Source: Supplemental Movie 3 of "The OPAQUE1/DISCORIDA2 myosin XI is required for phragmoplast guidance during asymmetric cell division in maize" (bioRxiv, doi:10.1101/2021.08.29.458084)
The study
The authors ask what OPAQUE1 (O1), a myosin XI actin motor, does in the asymmetric divisions that build maize stomata. In grasses, a subsidiary mother cell (SMC) on each side of a guard mother cell divides asymmetrically to give a small subsidiary cell next to the guard mother cell and a larger pavement cell. They compare o1 mutants with wild-type siblings.

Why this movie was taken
It is one of several live time-lapses of single SMC divisions. This one is an o1-N1242A mutant leaf (developing leaf 5 or 6 of a seedling) expressing CFP-TUBULIN, which labels microtubules; brighter grey means more tubulin signal. Single greyscale panel, spinning-disk confocal, 60X water lens. One frame every 6 min, 22 frames, so about 126 min. No clock, scale bar or labels are visible in the frames supplied, and the dividing cell is not marked.

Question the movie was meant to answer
How do the microtubule structures in an o1 mutant SMC change over the course of a division, and where does the new cell wall end up relative to where the microtubules were at the start?

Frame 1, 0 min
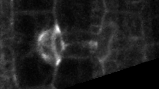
The subject is a maize stomatal complex being built. A guard mother cell (GMC) is flanked by two subsidiary mother cells (SMCs), each of which normally moves its nucleus against the GMC and divides off a small subsidiary cell. In plant cells generally, a cortical preprophase band (PPB) of microtubules marks the future division site. The spindle then separates the chromosomes, and a phragmoplast assembles the new wall outward toward the marked site, guided partly by actin. This SMC lacks normal O1, a myosin XI that moves on actin, so the movie can test whether the fault lies in setting up the site or in steering the wall to it. CFP-TUBULIN shows only the microtubules, so actin and the myosin have to be inferred.

The SMC to the left of the GMC is in late preprophase or prophase. Its nucleus already sits beside the GMC, outlined by perinuclear microtubules with two denser patches on its outer side. Two intense tubulin spots at the cortex, near the GMC's upper and lower corners, are probably the PPB cut in cross-section. Polarisation and site marking therefore seem to have occurred without normal O1. Across the GMC, a curved boundary suggests the other SMC has already divided. Tubulin patches at the GMC's two sides probably belong to its interphase microtubule band.

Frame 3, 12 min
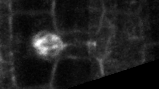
The SMC has entered mitosis, dismantling its PPB and gathering its microtubules into a spindle. By 6 min the cortical spot at the GMC's lower corner has nearly gone and the upper one has faded, while tubulin fills the formerly dark nuclear area, so the nuclear envelope has probably broken down. By 12 min both spots are gone, which supports reading them as the PPB, and thick bundles surround a darker centre where unlabelled chromosomes probably lie. This looks like prometaphase or an early metaphase spindle.

The spindle lies roughly across the SMC, with one end against the GMC and a brighter, broad outer end, an orientation suited to a small inner daughter. Tubulin freed from the PPB probably feeds it. From here microtubules no longer mark the site. In other plant divisions, proteins such as TANGLED1 retain that memory at the cortex, but this label cannot show them. PPB loss and spindle assembly evidently proceed without normal O1.

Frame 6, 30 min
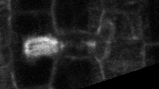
The SMC completes its spindle and then pulls its chromosomes apart, with the sharp change falling in the last 6 min. At 18 min the microtubules gather into two opposed masses, and by 24 min these flank a dark, unlabelled band lying across the spindle axis, most likely chromosomes aligned at metaphase. The uneven ends seen at 12 min were therefore a passing stage of assembly.

By 30 min the band has gone and the array is roughly a quarter longer and narrower, filled with parallel microtubules, which indicates anaphase. Dark gaps just inside its outer end may be separated chromosomes. The inner end stays beside the GMC while the outer end advances into the SMC, probably driven by sliding and growth of midzone microtubules. Spindle function and its GMC-facing orientation thus look intact without normal O1. The midzone, where a phragmoplast should form, lies farther from the GMC than the former PPB spots, so a wall must curve to reach them.

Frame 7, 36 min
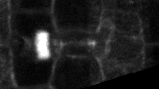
The SMC has moved from anaphase to cytokinesis, replacing its spindle with a young phragmoplast in a single 6-min interval. Microtubules have disappeared from the pole regions and concentrated at the former midzone in a dense bar lying across the old spindle axis. The bar is less than half as long as the spindle along that axis but roughly a third broader across it. Tubulin released from the poles probably feeds this array, whose microtubules guide vesicles to a forming cell plate; saturated signal would hide any plate line at its middle. Faint tubulin on either side probably surrounds the separated daughter nuclei, the inner one beside the GMC.

Phragmoplast assembly and placement at the midzone thus proceed without normal O1. The array is nearly straight, slightly tilted, and its edges have not reached the former PPB sites near the GMC's corners. Guidance during expansion, the step that could expose an O1 defect, is still to come.

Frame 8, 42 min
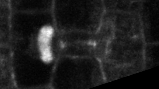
The SMC is expanding its phragmoplast toward the cortex and has begun to bend it around the future subsidiary cell. In 6 min the array lengthens by roughly 30%, growing at both ends, and the straight bar becomes an arc whose ends turn toward the GMC, the upper one more strongly. The middle also sits slightly closer to the GMC, so the whole array may have shifted as well as curved.

Tubulin signal is now weaker in the middle than at the ends, and no longer saturated. Microtubules are probably being lost where the plate formed first and added at the leading edges, as in other plant phragmoplasts. Faint tubulin beyond the outer face has also faded, consistent with loss of the last spindle-pole microtubules.

The ends are heading toward the former PPB sites near the GMC's corners, the upper one already close to the wall, though attachment is not resolved. Early curvature therefore does not require normal O1; accurate arrival remains untested.

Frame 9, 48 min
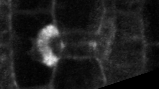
The SMC's phragmoplast has nearly closed around the future subsidiary cell in this optical plane. Both ends have grown inward over 6 min, turning the shallow arc into a deep C whose tips meet or almost meet the GMC-side wall near its two corners, where the PPB spots sat. The middle stays about as far from the GMC, so the new curvature comes from growth at the ends rather than a shift of the whole array.

The middle has thinned and dimmed while the tips stay bright, strengthening the case for microtubule loss behind and assembly at the leading edges. The dark space inside the C probably holds the inner daughter nucleus.

So this o1 mutant cell has so far steered its phragmoplast toward the marked site, perhaps through PPB-derived cues or actin links that do not need normal O1. Fusion is not resolved, and the expanding edge at other depths could still miss.

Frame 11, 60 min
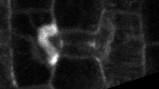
The SMC's phragmoplast stays anchored near both GMC corners while the part between them changes shape, so the division is now asymmetric along the future wall. Its tips barely move over 12 min. The lower arm first buckles toward the GMC by 54 min, then straightens into a diagonal by 60 min, while the upper arm keeps its bulge and bends sharply. The plate beneath is probably still soft enough to be reshaped by tension or by the outer daughter's cytoplasm.

The lower tip condenses into an intense tubulin spot by 54 min and persists, suggesting microtubules concentrating where the edge meets the cortex. The upper end stays bright but broad, spreading from the wall into the bulge. The arc between stays full of microtubules 24 min after the bar formed. In the study's wild-type movie the middle has cleared within 12 min of that stage, leaving two compact spots, so this cell is slow to finish. Loss of O1 may be the cause, but that compares single cells.

Faint strands appear in the outer daughter, probably interphase microtubules returning. The phragmoplast's ends remain close to the former PPB sites in this plane; a misplacement is not evident yet.

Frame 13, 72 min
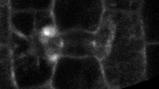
The SMC is now taking apart the middle of its phragmoplast, but the upper edge is no longer concentrated at the cortex where it had arrived. The lower arm fades first, by 66 min, and by 72 min mostly haze joins two tubulin masses. The middle therefore clears about 36 min after the bar formed, against about 12 min in the study's wild-type cell. Microtubules are probably depolymerising where the plate has matured and persisting where the edge is still building or fusing.

The two ends now differ. The lower mass shrinks and dims against the wall near its former PPB spot, consistent with attachment there. The upper mass rounds up, and from 66 min its brightest core lies about a third of the GMC's height out into the SMC, while the signal beside the wall falls by roughly half from its 60 min level. In the wild-type movie both final masses sit against the wall at the PPB sites.

This is the first sign of misguidance, and it comes after the upper end reached the right corner. In other o1 mutant cells the phragmoplast likewise goes astray after initial contact (PMC10291019). An edge still expanding correctly at another depth remains possible.

In the outer daughter, strands radiate from a hazy region that probably surrounds its nucleus, strengthening the case for returning interphase microtubules.

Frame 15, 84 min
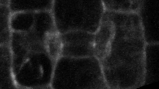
The SMC has finished cytokinesis in this plane, dismantling its phragmoplast to leave a small subsidiary cell enclosed beside the GMC. The lower tubulin mass is gone by 78 min. The upper one, now dim, still has its core away from the GMC-side wall at 78 min and vanishes by 84 min, so the upper edge finished last. The phragmoplast lasted about 48 min, against about 18 min in the study's wild-type movie, as expected if the edge was slow to complete its attachment.

Tubulin now outlines the new cell, probably as cortical microtubules along the new boundary. That boundary leaves the GMC's upper corner almost at right angles, turns sharply near where the bright upper core sat, and tapers to the lower corner. Both ends lie close to the former PPB spots, so the first contacts were kept. The shoulder suggests that the upper part of the wall was built along the displaced edge, a small outward divergence late in expansion. One plane cannot show where that edge finally fused.

In the outer daughter, clearer outlines and strands suggest interphase microtubules returning, though a focus shift may contribute, since the undisturbed neighbour's end wall also brightens.

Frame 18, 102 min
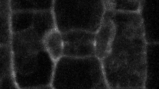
The new subsidiary cell is settling, and its outline in this plane becomes a smoother dome. By 90 min its squared outer shoulder has rounded off, and by 102 min a continuous curve runs from just outside the GMC's upper corner to its lower one. The young wall may still be pliable and smoothed by tension or by pressure from the inner daughter. A focus shift is at least as likely, because end walls of cells that are not dividing change brightness over the same minutes, so the shoulder may persist at another depth.

CFP-TUBULIN lines the whole cell, consistent with a cortical array, and no phragmoplast returns. Both wall ends remain near the former PPB sites, so any misplacement is small here. Holding those ends does not exclude a late divergence elsewhere along the edge. The opposite subsidiary cell extends well past the GMC's upper corner; whether that wall was misguided is unknown, since its division was not recorded.

The outer daughter loses its bright strands and shows diffuse cytoplasm beside a dark, probable vacuole. The GMC keeps its lateral tubulin patches, supporting a persistent interphase band.

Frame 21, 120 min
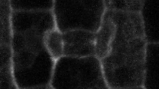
The new subsidiary cell holds its place beside the GMC, and its division appears complete, with only small changes over these 18 min. CFP-TUBULIN still lines its whole boundary, consistent with a stable cortical array, and no phragmoplast reappears. Both wall ends stay within about a tenth of the GMC's height of the former PPB spots.

The upper outer shoulder looks squarer again by 114 min and stays so at 120 min, so I overstated its smoothing at 102 min. A small focus change, exposing a different part of the curved wall, explains a shoulder that fades and returns better than steady smoothing does. The shoulder lies where the upper phragmoplast edge lingered away from the wall, which fits a small, lasting divergence there.

The GMC's patch beside the new cell weakens somewhat, while the one beside the opposite subsidiary cell shows no lasting change. Its interphase band therefore persists; the one-sided fading could be local remodelling or focus.

The outer daughter keeps hazy cytoplasm between probable vacuoles. In this plane, the o1 mutant SMC has kept its first contacts at the marked site but probably guided the last part of its upper edge less accurately. One cell cannot show how often this happens.

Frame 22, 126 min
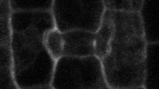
The new subsidiary cell keeps its shape and position, so the division has reached a stable end state. Along its squared outer shoulder, the CFP-TUBULIN signal now partly resolves into two parallel lines with a slightly darker gap. These are probably cortical microtubules of the subsidiary cell and the outer daughter lying on either side of the new wall, although a curved wall caught obliquely could look similar.

The GMC's patch beside the opposite subsidiary cell stays compact, while the one beside the new cell is more diffuse, so its interphase band has not broadly loosened. The upper part of the opposite subsidiary cell's wall blurs, which fits a small focus change.

Both ends of the new wall still meet the old wall near the former PPB spots, while the upper shoulder remains. In this plane, this o1 cell marked its site and brought its phragmoplast there. The fault, if the shoulder records one, came after contact and was small. That argues against an absolute need for normal O1 in early guidance and fits a role in holding the edge on track late, which needs many cells and wild-type siblings to test.

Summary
A maize SMC builds a subsidiary cell by marking a cortical site with a PPB, then guiding its phragmoplast back there after the PPB is gone. In this o1 mutant cell, a nucleus lay against the GMC at 0 min, with probable PPB spots near the GMC's corners. The spots disappeared by 12 min as a spindle formed with one end facing the GMC. Metaphase probably came at 24 min and anaphase by 30 min. A straight phragmoplast stood at the midzone by 36 min, grew at both ends, curved by 42 min and reached or nearly reached the GMC-side wall near the PPB sites by 48 min. Its arc was lopsided at 60 min. From 66 to 78 min the lower mass faded against the wall, while the upper mass's core lay about a third of the GMC's height away from it. All phragmoplast signal was gone by 84 min. The small subsidiary cell then kept its position to 126 min, with an upper shoulder near where that core had been.

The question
The mutant SMC passed through PPB, spindle, phragmoplast and probable cortical array in the usual order. Compare the PPB spots at 0 min with the phragmoplast tips at 48 and 60 min, the upper mass at 66 to 78 min and the boundary at 84 and 126 min. First contact was accurate, and both wall ends in this plane finished within about a tenth of the GMC's height of the PPB spots. The upper edge then lingered off the wall, which probably left a small outward divergence. The study's own description of this movie likewise calls it slightly misguided near the end of telophase. Site marking and early guidance therefore do not need normal O1; late guidance may. The answer is partial, because the wall, actin and other depths were not shown, and one cell cannot give a frequency.

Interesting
First, the phragmoplast lasted about 48 min, against about 18 min in the study's wild-type movie and about 54 min in its more severely misguided mutant cell. O1 may help the edge complete attachment, so that misguided edges persist. Confidence is high for the timings and low for the cause, with one cell each; timing many divisions, separating guided from misguided mutant cells, would test it.

Second, the two edges finished unequally: the lower stayed at the wall and was gone by 78 min, while the upper core moved off the wall by 66 min and vanished by 84 min. The upper edge may have been misguided after contact, or still expanding properly at another depth. Confidence is moderate for misguidance; fast three-dimensional imaging with a membrane marker and TANGLED1 would decide.

Third, the opposite subsidiary cell extends past the GMC's upper corner by roughly half the GMC's height throughout. Its phragmoplast may have missed its site, or its PPB may have been misplaced. Confidence is low, because its division was not recorded; imaging both flanking divisions with a retained site marker would separate these.

